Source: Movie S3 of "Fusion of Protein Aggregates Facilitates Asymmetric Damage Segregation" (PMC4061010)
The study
The authors film protein aggregates, a form of cell damage, in living Schizosaccharomyces pombe and combine this with a mathematical model, to ask how aggregates appear, move and are shared between the two sister cells at division, with and without stress.

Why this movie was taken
Wild-type fission yeast divides in the middle into two sisters of equal size. Here the cells lack pom1 (Δpom1, strain MC75), a mutant in which the division plane is displaced off-center, so the two sisters differ in size. The caption mentions no stress treatment. Green is Hsp104-GFP, a disaggregase that binds aggregated proteins; bright puncta mark aggregates, and the paper also describes diffuse signal in the nucleus and cytoplasm. Grey is bright field, showing cell outlines. Single panel: bright-field image overlaid with a maximum projection of a 10-image z-stack, taken every 10 min; printed clock in minutes, 0 to 600. Scale bar 5 µm.

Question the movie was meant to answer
When a cell divides into sisters of unequal size, how are the aggregates distributed between them?

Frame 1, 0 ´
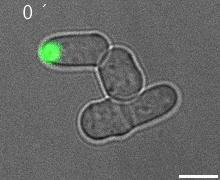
Fission yeast cells are walled rods that grow at their tips and divide by building a septum across the cell. Pom1 is a kinase concentrated at the cell ends. In other work it keeps the division machinery away from the tips, so without it the septum can form off-center and yield a longer and a shorter sister. Hsp104 is a disaggregase that binds misfolded, clumped protein, so an Hsp104-GFP punctum marks an aggregate. The experiment asks whether an aggregate's inheritance follows sister size, or simply which side of the septum it lies on.

At the start, one cell carries a single large aggregate at its free pole, away from its neighbor. The signal spans about 3 µm and most of the cell's width, though glare from a very bright focus probably exaggerates its size. A single mass this large suggests that smaller aggregates have already fused, which was not filmed. The adjoining cell is shorter and has no visible focus; the two are probably unequal sisters of a recent division. The lowest cell is already septated, with a broader and a narrower compartment, both without foci. The carrier shows no septum, so its aggregate has yet to be allotted, and its polar position would favor whichever sister inherits that end.

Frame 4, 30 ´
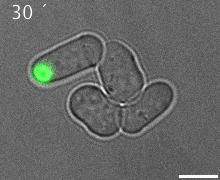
The septated cell finishes dividing: its sisters stay joined through 20 min, then by 30 min have hinged apart into a V with rounded new ends. In fission yeast, glucanases dissolve the primary septum and surrounding wall, and turgor then bulges the new ends outward, so a separation this abrupt probably marks the last wall link giving way. The broader and narrower sisters both lack a visible focus. This division therefore says nothing about how an aggregate is shared, and neither sister has formed a detectable new one.

The carrier swings gradually about its contact with the shorter neighbor, mostly before that separation, while its end at the contact becomes rounder. This fits two recent sisters still settling apart, though pushing by growth is also possible. Its aggregate turns with the cell and stays at the same pole as a single mass, so it is probably too large or too confined to diffuse away quickly. The carrier still has no septum.

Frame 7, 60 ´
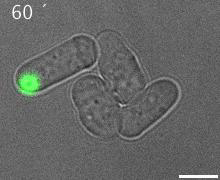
All four cells are now in interphase tip growth, adding wall at their ends while turgor drives extension. The carrier lengthens by about 1 µm. Its shorter neighbor grows by a similar amount, mostly at the end beside the carrier, and the newly divided sisters extend mainly at their far ends. In other work, fission yeast usually resumes growth at the old end, which fits the last pair.

The carrier's aggregate stays as one mass of roughly the same size near the free pole, while the cell lengthens between it and the contact end. Either the contact end is growing, or the free tip is growing and the aggregate is shifting along with it; the wall carries no landmark to tell these apart. Either way, the lengthening has not left the aggregate stranded mid-cell, where a septum's exact position would matter more.

No cell shows a new focus or clear septum, so the aggregate's inheritance remains undecided.

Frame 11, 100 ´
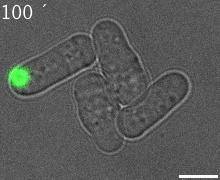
The aggregate proves mobile within its pole but does not leave it. The single mass crosses about 1 µm from one flank of the carrier's free end to the other, mostly by 90 min, then stays close to the far flank. It is therefore not fixed to one patch of wall. Probably it drifts in the cytoplasm, hemmed in by its own bulk and the curved end; active transport is possible but not needed to explain so small a shift. It shows no lasting split or shrinkage, so Hsp104 is bound without visibly dissolving it.

The three focus-free cells continue tip growth, each by roughly 1–2 µm, while the carrier lengthens less. The neighbor now bulges past the carrier's contact end, which has flattened, consistent with two turgid cells pressing together. This push may also account for part of the carrier's outward shift. No septum is clear, so the aggregate remains placed for whichever sister inherits the free pole.

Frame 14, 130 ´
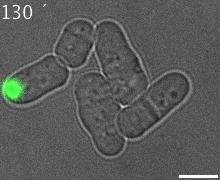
The carrier divides and the whole aggregate goes to its longer sister. A septum shows by 110 min, clearer at 120 min, crossing the rod nearer the neighbor and leaving compartments of roughly 7.5 and 4.5–5 µm, the misplacement expected without Pom1. By 130 min the sisters have snapped apart at an angle and turgor has rounded their new ends. The aggregate stays one mass at the free pole, well away from the septum, and no focus appears in the shorter sister. The septum need only have partitioned the cytoplasm around a nearly stationary object; no sorting mechanism is required. Because the larger sister also holds the aggregate's pole, this single division cannot separate size from position.

A faint line in the shorter sister may be a second septum, but is unconfirmed. The narrower sister from the earlier division has now septated, roughly medially, so loss of Pom1 does not displace every division equally. It has no focus to share.

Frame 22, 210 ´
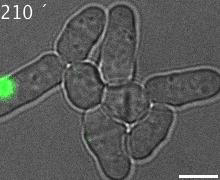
Three cells complete division without sharing any aggregate, since none had a visible focus to share. The medially septated cell parts first, by 140 min, when septa already cross the two remaining older cells off-center. The broad cell separates by 160 min and the carrier's former neighbor by 170 min, each leaving a short, rounded sister, as expected without Pom1. A dark stripe across one short sister could be a septum or a tilted edge. The carrier's short sister grows without splitting, so the faint line suspected at 130 min was probably not a septum.

The aggregate stays a single mass but no longer caps the tip: between 140 and 150 min it shifts about 1 µm inward, leaving a thin band of cytoplasm beyond it. So fast a step is probably movement within the cell rather than growth alone. From about 160 min the tip leaves the field, and at 210 min the aggregate's outer part does too. Since polar position is not permanent, where the next septum falls matters more.

Very faint Hsp104 specks in both daughters of the broad cell may be new aggregates, but are near background.

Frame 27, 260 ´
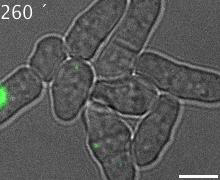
The carrier divides again, and the whole aggregate again stays in the compartment it already occupied. A septum crosses the cell by 240 min, close to the contact end, and by 260 min turgor has rounded the new ends and the sisters have hinged apart. The cut-off sister is about 4 µm long and shows no focus; the aggregate-bearing sister, partly out of view, is longer. The mass lay wholly beyond the septum even though it no longer capped the tip, which again fits passive partitioning. Size and position remain coupled, since a septum placed far from the aggregate also makes the aggregate's side larger.

The specks suspected at 210 min persist and brighten in both daughters of the broad cell, so small aggregates probably arise anew without added stress, or grow from clumps too dim to see. The longer daughter shows a second, dimmer spot from 250 min and perhaps a faint septum.

A focus-free long cell has septated by 260 min. The short sister's dark stripe fades from 220 min as that cell changes shape, without any division, so whether it was wall, fold or tilt is still unknown.

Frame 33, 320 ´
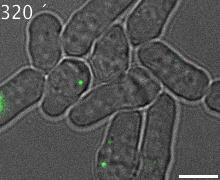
Small aggregates formed without added stress are persisting and enlarging, and the first of them has been allotted by a division. In the longer daughter of the broad cell, the suspected septum is clear by 270 min, just beyond the speck, and the sisters appear to have parted by about 290-300 min. The focus stays on its original side, although it lay within roughly 1-2 µm of the septum, so polar position is not required for whole inheritance. The other sister is mostly out of view, so neither its size nor any foci can be judged. A second dim speck at 320 min is tentative.

In the shorter daughter, the focus becomes brighter and more compact while shifting about 2 µm along one flank, partly because the cell itself turns. Probably it gathers more misfolded protein and diffuses readily because it is small. A curved fold or wall-like line also appears at the pole beside it from 290 min.

Two other cells divide with no persistent focus to share, separating by 280 and 310 min. The former neighbor's short sister shows its dark stripe again from 280 min but stays undivided. The carrier's cut-off sister lengthens but remains focus-free, while the large aggregate is mostly beyond the field, so its apparent dimming means little.

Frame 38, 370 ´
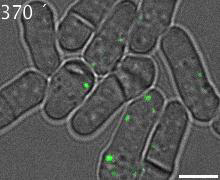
Aggregate formation is now spreading through the colony, with small foci appearing in cells that inherited none. The right-hand neighbor gains a dim focus from about 330-340 min that persists and strengthens, and the upper central cell gains two weak ones. Since these cells are separate, the foci probably nucleate locally, although growth from unseen clumps or mild light stress from imaging could contribute.

The longer daughter of the broad cell accumulates most. Its tentative second speck is now clearly real, its main focus enlarges, and two faint specks at its growing tip at 350 min become a broader patch, then one bright and one small focus. Fusion is possible but unresolved. The tip grows about 2 µm farther from the main focus, which stays behind.

Several cells septate but none has parted by 370 min. The former neighbor's short daughter has an off-center septum (about 8 and 5 µm), with its dark stripe wholly inside the shorter compartment; of two others, one has only a faint speck, on the visible side of its septum. The large aggregate was last seen at the field's edge at 340 min. By 370 min a faint septum crosses the cell that carried it, leaving a focus-free compartment in view, so the aggregate probably lies on the other side.

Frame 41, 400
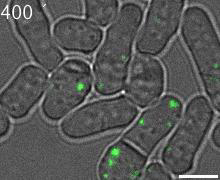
The most aggregate-laden cell now divides its load: the broad cell's longer daughter completes a visible septum by 390 min, with Hsp104 foci on both sides. The growing-tip sister receives three, including the enlarged tip focus, while the other keeps the bright main focus and several smaller ones. With aggregates scattered along the rod, a septum partitions them by location without cutting or moving any; the main focus lies only about 2 µm away yet stays whole. The second sister extends out of view, so the split cannot be related to sister size.

The original carrier's line divides a third time. Its septum is sharp at 380 min and the sisters part by 390 min, leaving in view a sister of about 5 µm with no focus. The large aggregate was last seen beyond the new septum, so it has probably gone to the other sister, which is mostly out of the field.

A small focus approaches the main one in the laden cell, appears to touch it at 390 min, then is separate again at 400 min. Overlap in the projection, or brief contact without fusion, fits better than merging.

The shorter daughter's focus enlarges and drifts about 1 µm inward. The right lower cell separates by 380 min, its faint speck remaining on its original side. Two other pairs part with no clear focus to share.

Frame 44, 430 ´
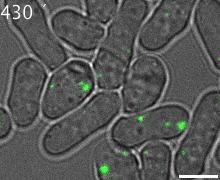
The aggregate-laden pair comes apart without redistributing its load. The septum seen at 400 min has given way to curved new ends by 410 min, and the sisters then hinge apart. The growing-tip sister swings round, carrying its three foci in the same order: large at the old tip, faint behind it, and medium along one flank. Separation therefore preserves the partition the septum already made. In the other sister, the main focus elongates at 410 min, then becomes one compact spot. This is compatible with fusion of the nearby small focus, so my earlier preference for mere overlap is less secure. A separate spot at 420 min near the field's edge leaves it unresolved.

The upper central cell shows a probable septum by 430 min, cutting off a compartment about 5 µm long from a longer one. One weak focus appears to lie on each side, so neither size class seems exempt.

The broad cell's shorter daughter keeps its main focus, and a faint second one strengthens at the opposite flank, suggesting continued local formation.

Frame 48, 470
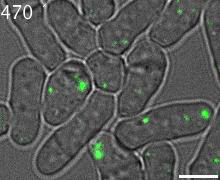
Two foci in the sister that kept the bright main aggregate now come together. The smaller one moves along the new end and is still separate at 460 min, but by 470 min the two form one elongated, two-lobed mass. Both lobes are still distinguishable, so this may be contact, or overlap in the projection, rather than fusion.

The growing-tip sister extends by about 3 µm, almost all at its old tip. Its large aggregate shifts between flanks yet keeps up with that tip, while the medium focus stays near the opposite end, so growth spreads the load apart. Confinement or association with the growing pole could explain this.

The upper central cell's septum is confirmed, and its sisters part by 470 min. The short sister takes one focus and the longer one two weak ones, so both inherit aggregates, consistent with partitioning by position. A focus-free cell now septates strongly off-center (about 4 versus 9 µm) with nothing to share.

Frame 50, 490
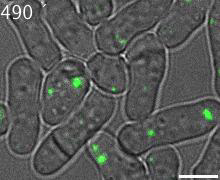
Aggregates meet repeatedly over this interval, but no fusion is established. In the growing-tip sister, the faint focus approaches the large tip aggregate, about 2 µm away at 480 min, and by 490 min only a single elongated mass remains at that pole. In the broad cell's shorter daughter, a dim satellite joins the main focus as a lobed mass at 480 min, then one compact spot. Coalescence of drifting aggregates could explain both, but touching or overlap in the projection would look the same. In the wild-type film of this study, two foci touch, part and only later appear as one.

In the sister of the growing-tip cell, the two-lobed mass resolves into two foci, so that contact did not become fusion.

An Hsp104 mass reappears at the field's edge from 480 min, inside the far sister of the carrier line's third division. It is probably the original large aggregate, inherited whole by that sister.

The strongly off-center septum is now sharply defined, but its sisters remain joined. Neither compartment has a clear focus; a faint speck in the longer one at 490 min is tentative.

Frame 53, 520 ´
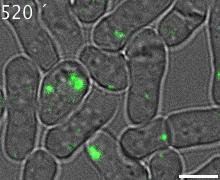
The growing-tip sister now divides and splits its load by location. A septum is faintly visible at 510 min and clear, with a notch, by 520 min. It leaves the medium focus in a compartment about 6 µm long and the large tip aggregate in a somewhat longer one (at least 7 µm, partly out of view). The medium focus drifts about 1 µm toward the division site yet stays whole within 1 µm of the septum, so the shorter sister inherits an aggregate lying on its side.

The broad cell's shorter daughter now accumulates quickly: its main focus and adjoining lobe gain nearly twofold in signal between 490 and 520 min. The lobe is distinct again at 510-520 min, so the two had not fused, and the growing-tip mass likewise shows two touching spots at 500 min. The two foci in the lower cell now form one elongated mass, but their earlier contact failed, so fusion is unproven.

The mass at the field's edge is brightest at 500 min, which shows that the carrier's far descendant still holds a large aggregate.

The strongly off-center pair parts by 500 min. Its short sister is focus-free, while weak specks in the longer one persist from 510 min and may be new aggregates.

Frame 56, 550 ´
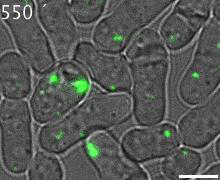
The growing-tip sister's division ends without moving its aggregates across the septum. By 530 min the new ends are rounding, then the sisters hinge apart. The short sister keeps its medium focus whole. Its turgid new end and growth add about 1 µm, leaving that focus about 1.5-2 µm from the end, so a position beside the septum did not change its inheritance.

The left-hand cell shows a septum at 530 min and separates by 550 min into sisters of about 6 and 9 µm, carrying only faint signal. In the former neighbor's line, an off-center line now lies beside the long-standing dark stripe and is probably another septum.

Fusion now looks more likely in two places. In the broad cell's shorter daughter, the lobed main focus is a single mass from 530 min, about 2.4 µm across and roughly a quarter brighter in total than at 520 min, while the second focus stays separate and also brightens. In the lower cell, the elongated mass does not re-separate over 30 min, but neither does it round up.

The weak specks below the broad cell's daughter persist and one strengthens, supporting local formation.

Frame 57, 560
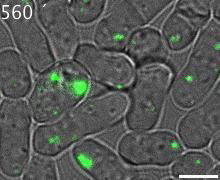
The cell with the suspected off-center line divides, confirming that the line was a septum. Its sisters snap apart within one frame into a rounded one of about 4.5 µm and a rod of about 8.5 µm, the inequality expected without Pom1. The longer sister retains its faint Hsp104 speck well away from the division site. A dim speck in the short sister is tentative, so this pair says little about sharing.

The sudden bulging of the new ends, probably driven by turgor as the last wall link fails, pushes and tilts neighboring cells. Their foci mostly travel with them: the medium-focus sister shifts and keeps its aggregate near the same end, so this displacement is largely cell movement rather than intracellular transport.

The broad cell's shorter daughter now has a compact main focus, and the lower cell's elongated mass remains single, both favoring fusion. A diagonal line in the upper cell may be a new septum, with its bright focus wholly on one side.

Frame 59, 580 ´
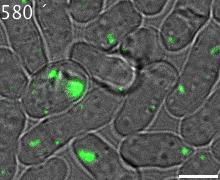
The upper cell's diagonal line was a septum: its sisters separate by 570 min into rounded new ends. The bright focus stays whole in one sister, near the pole away from the division site, and no clear focus appears in the visible part of the other. That cell continues beyond the field, so relative sister size cannot be judged, but the outcome again fits partitioning by location.

Elsewhere the cells are mainly extending and pushing one another. The long rod beneath the broad cell's shorter daughter lengthens by roughly 1.5–2 µm without a clear septum, and its two foci travel with its far pole. The medium-focus sister grows by about 1 µm, its aggregate remaining close to the same end. Much of this movement is probably whole-cell displacement and growth, since each focus largely keeps its place relative to its pole.

The shorter daughter's main focus stays a single mass and keeps enlarging, to about 2.7 µm across, so it is still gathering Hsp104-bound protein. The lower cell's elongated mass stays single without rounding up, which leaves full fusion open. The last-divided longer sister's speck persists, but remains faint.

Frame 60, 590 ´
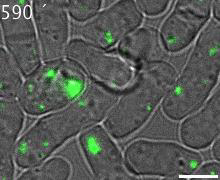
The aggregate load of the broad cell's shorter daughter keeps rising. Its main mass gains about a fifth in signal and area within this frame, to roughly 3 µm across. It also shows a distinct small focus near the opposite pole, where only a haze was visible at 580 min, and the speck along its lower flank brightens. The long rod beneath shows a stronger faint speck near its other end. However, foci brighten across most of the field in this frame, so these small gains may be an imaging change rather than new aggregation; only the main mass extends a rise already under way for hours.

The rod's two established foci move roughly 1 µm toward the far pole, more than the cell itself shifts. Some movement within the cytoplasm is therefore likely.

The lower cell's elongated mass turns to lie more along the cell axis, yet stays single as the cell is displaced, which again favors fusion or firm contact.

A faint transverse line in the upper-left cell may be a new septum, cutting off a compartment of about 4.5 µm with only a weak speck. The brighter focus would lie on the other side, but the line needs confirmation.

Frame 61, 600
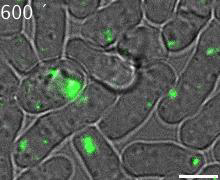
The upper-left cell's faint line is confirmed as a septum: its sisters hinge apart within this one frame, and both new ends round out as turgor bulges the freed walls. The short sister, about 5 µm long, keeps only weak Hsp104 specks. The brighter focus lay on the other side at 590 min and is now beyond the field, so its final position and its sister's size cannot be judged.

The small gains of the last frame do not hold: the broad cell's shorter daughter's new polar focus fades to haze, the long rod's speck near its other end becomes diffuse, and several other foci dim slightly together. A field-wide brightness change explains this better than dissolution. The main mass of the shorter daughter runs against that trend and still grows, to about 3 µm across and near fourfold its signal at 490 min, so accumulation there is real and fast. The lower cell's mass stays joined but slightly waisted, so its lobes may be touching rather than fully fused.

Overall, the interpretable divisions show aggregates staying on whichever side of the septum they already occupied. Short sisters sometimes inherit them and sometimes do not, which favors position over size.

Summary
Hsp104 binds clumped protein, so each punctum is an aggregate. The septum divides the cytoplasm together with whatever lies on each side. Without Pom1 many septa form off-center, though not all (one was nearly medial at 130 min).

At 0 min one cell carried a single large aggregate at its free pole. Two divisions (septa at 110 and 240 min; sisters apart by 130 and 260 min) left it whole in the longer sister, before it left the field after 340 min. That line divided a third time (septum 370–380 min, apart by 390 min). The sister in view had no focus, and a large mass, probably the same aggregate, showed at the field's edge in the other at 480–510 min. Small foci appeared elsewhere from about 210 min and spread through other cells from 330 min without added stress, probably by local nucleation. They enlarged and drifted, and some probably fused. Aggregate-laden cells shared multiple foci at 390–410, 430–470 and 510–550 min, and no focus was seen crossing or being cut by a septum. By 600 min many cells carried foci, the largest load in view being in the broad cell's shorter daughter, whose main mass grew about fourfold after 490 min, to about 3 µm across.

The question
Partly answered. Aggregates went to whichever sister formed around them, with no visible sorting by size. The longer sister kept the large aggregate at 110–130 and 240–260 min, but size and position were coupled there; at 370–390 min the sister sizes could not be compared. More telling, at 430–470 min the short sister received one focus and the longer one two weak ones. At 510–550 min a sister of about 6 µm kept a focus within 1 µm of the septum, while the larger tip aggregate went to the other, only modestly longer (at least 7 µm). Shorter sisters are therefore not exempt. Position-based sharing would still give larger sisters more on average. Too few complete pairs stayed in view to measure that bias.

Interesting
1. The broad cell's shorter daughter does not separate again after 160 min, while its sister's lineage divides repeatedly. It swells, becomes internally granular and accumulates Hsp104 ever faster. A curved fold or wall-like line near one pole, present from about 290 min, could be a failed septum. This could be aggregate-linked arrest, or a sick cell that accumulates aggregates as a consequence. The second fits other work, where fission yeast deaths were preceded by sudden acceleration of aggregation, yet aggregate load neither slowed division nor started death (PMC5478097). Here too the carrier's line divided three times. I am fairly sure division stopped, unsure of the cause. Test: follow many such cells with septum, nuclear, cell-cycle and death markers, and vary Hsp104 activity.

2. Some aggregates keep pace with a growing pole (about 430–470 min) while others stay behind. This could reflect crowding or tethering at the tip, or the nucleus acting as a barrier, since the study's wild-type film reports that aggregates do not cross from one side of it to the other. Moderate to low confidence. Test: track foci against wall and nuclear landmarks, with actin or microtubules disrupted.

3. Aggregates touch without lasting fusion (470–520 min), and a joined mass stays elongated from 520 to 600 min. They may be solid-like and merge slowly, but projection overlap is possible. Low confidence. Test: fast three-dimensional imaging, two-color aggregates and FRAP.

